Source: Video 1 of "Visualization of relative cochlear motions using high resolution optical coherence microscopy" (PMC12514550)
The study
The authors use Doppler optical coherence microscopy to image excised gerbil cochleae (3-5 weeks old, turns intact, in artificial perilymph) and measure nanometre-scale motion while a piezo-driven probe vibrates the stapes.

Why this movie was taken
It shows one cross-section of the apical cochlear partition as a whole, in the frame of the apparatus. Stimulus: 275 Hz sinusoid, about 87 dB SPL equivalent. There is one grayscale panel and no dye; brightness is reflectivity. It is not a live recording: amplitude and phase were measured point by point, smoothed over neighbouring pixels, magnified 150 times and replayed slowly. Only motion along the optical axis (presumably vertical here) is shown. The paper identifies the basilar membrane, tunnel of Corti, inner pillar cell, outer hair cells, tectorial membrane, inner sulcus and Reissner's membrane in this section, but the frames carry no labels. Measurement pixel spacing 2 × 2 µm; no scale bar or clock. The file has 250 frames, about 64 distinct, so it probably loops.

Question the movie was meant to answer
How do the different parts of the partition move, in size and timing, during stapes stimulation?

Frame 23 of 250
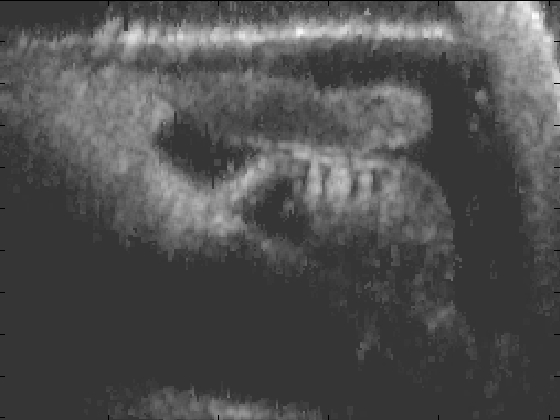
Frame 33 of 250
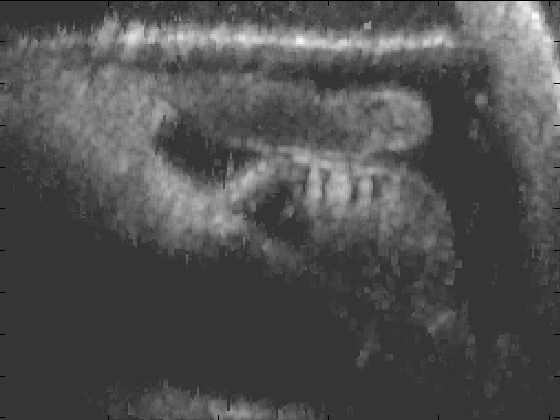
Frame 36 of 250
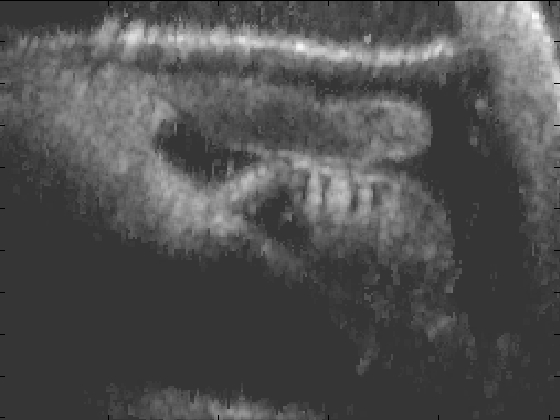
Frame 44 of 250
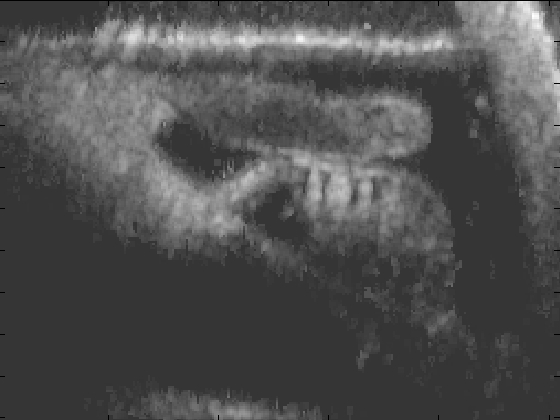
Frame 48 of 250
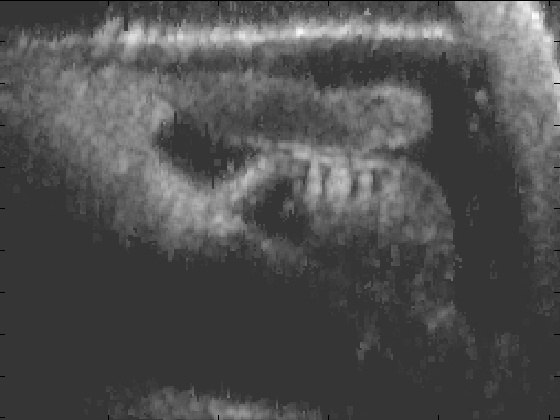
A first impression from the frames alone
The tectorial lobe turns later than the hair cells it covers. Frames 23 and 106 bracket a turn. The lobe returns to about the same height, while the outer hair cells and Reissner's membrane are already lower. The lobe also starts late at the opposite turn (13-19, 36-44), so a bias tied to one direction of motion is unlikely. My notes put the lag near 10 degrees (about 0.1 ms), less than one 24-degree replay step, and could not measure one nearer the limbus. A delay within a gel that otherwise follows the organ closely would make transverse hair bundle loading partly velocity-dependent. Subtectorial fluid drag, lobe inertia or gel viscoelasticity could cause it. All cycles replay one fit.

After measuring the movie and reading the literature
Tectorial membrane edge lags the hair cells
In one excised gerbil cochlea vibrated at 275 Hz, the free edge of the gel flap over the outer hair cells moves up and down about 9 degrees (0.09 ms) later than the cells, and the paper itself reports this lag in its abstract and phase map.

The cause of the delay described here cannot be tested with these files: they hold one cochlea, one frequency and one viewing angle. The delay itself is in the movie, but it is also a headline result of the source paper.

The tectorial membrane is the gel flap over the hair cells. The movie is one fitted cycle drawn as 15 poses 24 degrees apart and looped. I tracked each structure vertically and fitted a sine. The lobe lags the outer hair cell rows by about 9 degrees (194.7±0.4 against 185.4±0.7), or 0.16 rad and 0.09 ms. Between frames 23 and 106 the lobe changes height by 0.85 pixel, while hair cells, flank and Reissner's membrane are 1.3, 3.0 and 4.8 pixels lower. The lag is similar on both strokes, and known injected lags were recovered within about 1 degree.

In separate columns the lag exceeds twice its fitting error in 9 of 9 outer columns, but in only 3 of 10 inner ones, and the innermost shows a 12-degree lead. The animation therefore shows an outer-edge lag clearly and an inner gradient poorly. Reissner's membrane matches the hair cells only in its outer part; further in it is up to about 15 degrees earlier. These columns are not independent, and the errors say nothing about biological variation.

In the outermost four windows, lobe motion relative to the organ is 12-15% of organ motion and 72-100 degrees behind it. Two windows further in gave 17 and 45 degrees. Video 2, the same data with reticular lamina motion removed, gives 65-102 degrees in the four outer windows and a larger motion, so agreement is only approximate.

The paper's abstract says the tectorial membrane lags the underlying cells by as much as 0.1 rad, and section 3.2 says the lag grows from the limbus. Fig. 5B plots it and Fig. 7E plots the relative phase. What is left is small: the movie and the map both exceed the abstract's figure.

The proposed meaning is only partly supported. A mechanical delay is plausible, but drag, inertia and gel viscoelasticity cannot be separated. Only axial motion was recorded, whereas bundle deflection is mainly radial shear (established knowledge), and beam-angle studies show that projection can alter relative phase. Earlier excised-gerbil papers describe nearly in-phase motion. Velocity-dependent bundle loading remains an inference. Verdict: real in this one preparation, and already reported.

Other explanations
The percentages overlap and are judgements.

1. Rendering, smoothing or tracking artefact, about 5%. Against: injected lags recovered, similar lag on both strokes, and Fig. 5B shows it. Smoothing across the boundary should dilute a lag rather than create one (inference). For: the smoothing window cannot be varied.

2. Projection of radial or longitudinal motion with another phase onto the single optical axis, about 25%. For: PMC9691626 shows relative phase between structures depends on beam angle; PMC9653280 found large phase variation in decomposed radial motion although raw phase varied little. The authors tilted the sample to align the OHC axis, which reduces but does not exclude it. Untested: one viewing angle.

3. Optical phase error from moving overlying layers, or drift during point-by-point scanning, about 10%. Against layers: organ tissue below the lobe in the same columns (x 345-385) is imaged through them and sits at 184-185 deg. Drift is untested.

4. Altered mechanics from the preparation (artificial perilymph, open apical hole, excised tissue), about 20%, compatible with the others. Untested.

5. Active OHC motion, about 3%: excised cochlea at about 87 dB SPL equivalent. Untested.

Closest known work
Nearest: PMC12514550 (source, opened): same lag, same preparation, same limbus-to-edge gradient, stated and plotted; relative phase plotted in Fig. 7E. Left as new: only that the lag measured in the movie (0.16 rad) exceeds the abstract's figure.

PMC9653280 (opened by passages): excised gerbil, 800 Hz-1 kHz examples; organ essentially in phase, tectorial membrane and reticular lamina similar in the transverse direction, phase variance in decomposed radial motion. Differs: no tectorial lag in the passages read.

PMC11102476 (opened by passages): excised gerbil, mechanical stimulation at kHz; nearly in-phase vibration, tectorial membrane and organ rotating about their bony edges. Differs: no tectorial lag in the passages read.

PMC9691626 (opened by passages): relative phase depends on viewing angle; basis of rival 2.

PMC3925081 (opened by passages): model in which shear phase matters for amplification; assumes a constant subtectorial gap, unlike the axial difference here.

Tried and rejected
- Tracking artefact, direction bias, region choice: tested and rejected.
- First tracker failed on Reissner's membrane at columns 360-440 (stuck near the search limit); replaced.
- Video 2 as an independent replicate: rejected, same data.
- A smooth gradient starting at the limbus, from the animation alone: not shown. Only 3 of 10 inner columns exceed twice the error and one leads by 12 deg. The paper states the gradient from its own data.
- 'Reissner's membrane agrees with the hair cells' throughout: narrowed to its outer part.
- Quadrature across the whole tectorial membrane: rejected; outer windows only.
- 64 distinct frames: 15 per cycle.
- Smoothing window, viewing angle, frequency, viscosity: cannot be tested with these files.

